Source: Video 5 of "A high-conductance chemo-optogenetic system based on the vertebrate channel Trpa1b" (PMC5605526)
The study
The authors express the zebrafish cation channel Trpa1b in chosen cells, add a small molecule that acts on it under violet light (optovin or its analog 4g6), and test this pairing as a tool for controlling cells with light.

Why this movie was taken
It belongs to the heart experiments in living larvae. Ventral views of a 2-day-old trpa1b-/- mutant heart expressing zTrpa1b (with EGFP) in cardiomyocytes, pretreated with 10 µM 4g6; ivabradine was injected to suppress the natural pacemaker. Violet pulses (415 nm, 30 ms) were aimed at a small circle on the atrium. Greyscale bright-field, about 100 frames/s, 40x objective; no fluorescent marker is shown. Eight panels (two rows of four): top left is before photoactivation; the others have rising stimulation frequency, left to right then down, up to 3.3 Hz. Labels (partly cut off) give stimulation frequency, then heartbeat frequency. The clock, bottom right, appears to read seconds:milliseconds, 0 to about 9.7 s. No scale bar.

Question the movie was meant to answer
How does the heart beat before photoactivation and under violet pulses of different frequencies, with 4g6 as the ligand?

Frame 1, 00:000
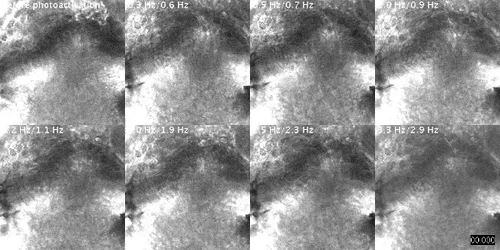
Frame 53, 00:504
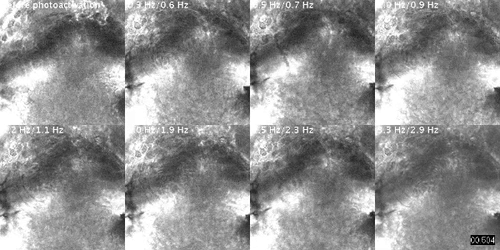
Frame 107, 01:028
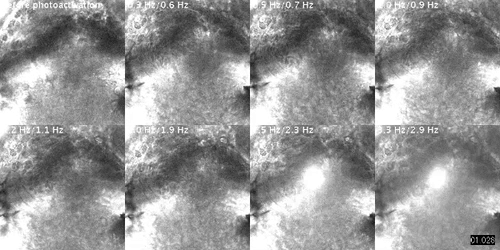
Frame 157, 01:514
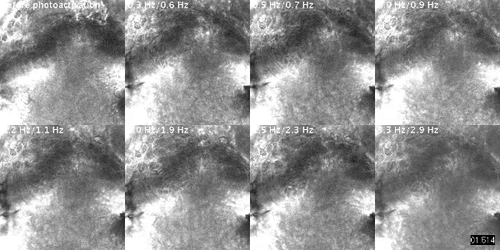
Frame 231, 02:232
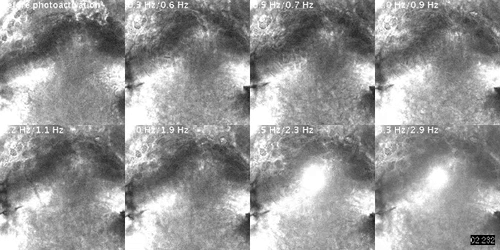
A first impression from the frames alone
A delayed movement follows each beat at slow pacing but alternate beats at 2.0 and 2.5 Hz. Seen: a movement peaking about 0.15 s after the atrium follows each beat at 1.0 and 1.2 Hz, every second beat at 2.0 and 2.5 Hz, and comes about every 0.75 s at 3.3 Hz. Inference: if it is ventricular, atrioventricular transmission or ventricular recovery limits the output to 2:1, and the heart can pump near 1 Hz while the atrium follows 2 Hz. Ivabradine also inhibits hERG [PMC8620628], so a long ventricular action potential is one possible cause; atrioventricular block is another. The ventricle is not outlined, and passive motion from alternating atrial strength remains possible.

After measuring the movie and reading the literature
Second heart region follows only some paced beats
In one fish larva whose atrium was paced by light, a second region at the edge of the heart, probably the ventricle, moved on exactly every second beat at 2.0 and 2.5 Hz, and a similar region in a second movie moved on only every second to fourth beat, so the published one-number heart rate may describe the atrium only.

In a larval zebrafish heart each atrial beat should pass to the ventricle. This movie paces the atrium with light; the paper reports that the heart follows 4g6 flashes 1:1, but its Methods count atrial contractions only. Fig 5, Fig S3 and the legends do not separate the chambers.

What cannot be tested comes first: no chamber is outlined, there is no voltage or calcium signal, and no movie lacks ivabradine. "Ventricle" and every cause are inferred.

The reader's observation holds. Motion near the top of the dark arch carries a half-frequency line at 2.0 and 2.5 Hz pacing. A delayed movement follows 9 of 9 beats at 1.0 Hz and 11 of 11 at 1.2 Hz, then exactly alternate beats in 19 of 19 at 2.0 Hz (1.36 vs 0.03 px) and 22 of 22 at 2.5 Hz (1.03 vs -0.55 px), the last with a template built elsewhere. At 3.3 Hz it is irregular, one to three atrial beats apart.

Some measurements run against a simple reading. The atrium is 7-8% larger on the large-movement beats, significantly, so atrial alternans had to be tested. Beats matched for atrial amplitude still separate without overlap (3 vs 5 beats at 2.0 Hz, 10 vs 8 at 2.5 Hz), and at slow rates larger atrial beats carry less late movement. Passive motion is therefore unlikely, not excluded. At 0.3 and 0.5 Hz the late movement is clear on only 1 of 6 and 3 of 7 beats, which a single recovery limit does not explain.

The optovin movie gives related results: alternate beats in 24 of 24 at 1.2 Hz, three beats apart in 6 of 8 gaps at 1.9 Hz, four apart in 9 of 10 gaps at 2.4 Hz. A first test there was mostly negative, the 3:1 map is weak, and nothing periodic was found at 2.8 Hz or above. A slow escape rhythm is less likely because alternation holds while intervals vary.

The best explanation is failure of A-V transmission or ventricular recovery on some beats (about 75%). In Video 5 the late movement lasts until about 0.49 s, near the 0.50 s cycle at 2.0 Hz. Ivabradine is a suspect because high doses block hERG, and hERG blockers or the breakdance mutation cause 2:1 block in zebrafish. Room temperature may also contribute.

So this is a known kind of event in a new setting, unreported in the source paper passages and figures examined. In these two hearts, one per ligand, the stated heart rate is atrial and probably exceeds the ventricular rate at the faster settings.

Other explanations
1. Atrial mechanical alternans moving neighbouring tissue passively: about 10%. For: the atrium is 8.3% and 7.1% larger on large-movement beats (p=0.002, 0.03). Against: amplitude-matched beats still split without overlap; the relation reverses at slow rates; it does not naturally give 4:1. The small atrial alternation may itself follow from ventricular load or filling (inference).

2. Ventricle excited 1:1 with alternating contraction (mechanical alternans): about 12%. For: would alternate; no electrical readout excludes it. Against: the late component is absent rather than reduced at 2.0 Hz, and the 4:1 run in Video 4 is not simple alternans.

3. Flash, frame or vibration artefact: under 3%. For: flashes saturate nearby pixels; a ~5 Hz ripple exists in slow panels. Against: at 2.0 Hz a flash precedes each beat by 0.14-0.21 s, flash frames were masked, the signal is local and survives 39 ms resampling.

4. Independent ventricular escape rhythm near 0.6 Hz in Video 4: about 15% for that movie. For: gaps near 1.6 s at three atrial rates. Against: 24 of 24 beats alternate while the gap varies from 1.43 to 1.79 s. It does not explain 19/19 and 22/22 in Video 5.

5. Room temperature or immature A-V conduction without drug effect: a rival cause for the same block, not separable here.

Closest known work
Nearest: PMC7844309 (opened), review of zebrafish long-QT models: hERG-blocking drugs give bradycardia and 2:1 A-V block in larvae; in breakdance zERG mutants a prolonged ventricular action potential lets only every other atrial depolarisation capture. Same: 2:1 pattern and a candidate mechanism. Left as new: the pattern under Trpa1b light pacing of the atrium, its dependence on pacing rate, and that the paper's heart rate is atrial only.

PMC8537674 (opened): review; high ivabradine blocks IKr (about 2-7 uM) and prolongs action potentials; mammalian.
PMC8620628 (opened): mouse Chagas study; says ivabradine inhibits hERG, citing others, so it supports the reader second-hand.
PMC8558220 (opened): zebrafish A-V canal genomics; context.
PMC10986788 (opened): ivabradine in zebrafish sleep; no A-V measurement in the passages read.
Not opened (title/abstract only): PMC9108390 (ivabradine and sodium channels), PMC12785441 (drug-induced A-V block in zebrafish), PMC6117584 (all-optical A-V work).

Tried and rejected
- My earlier wording that the atrium hardly differs between beat sets was too generous: amplitude alternates 7-8%, significantly. The matched-beat test was added because of it.
- A whole-region single-translation trace hid the alternation at 2.5 Hz; the windowed map and template replaced it.
- The first flash mask marked atrial beats as flashes in slow panels; tightened from a check.
- Two scripts failed on shape errors, rerun as a check.
- A first late-beat alternation test on Video 4 was mostly negative (highest z 4.7 at 0.3 Hz; 2.2 at 0.5 Hz; 3.0 or less elsewhere). Lag correlation with downsampled Video 5 as positive control and period maps found the 2-, 3- and 4-beat patterns. These were chosen after that weak first result.
- Beat grouping in a check uses a threshold on the first component; missed events may be real or sub-threshold.
- Flashes were not reliably detected in Video 4, so its beats cannot be tied to individual pulses.
- Progressive conduction delay (Wenckebach) was not measured.

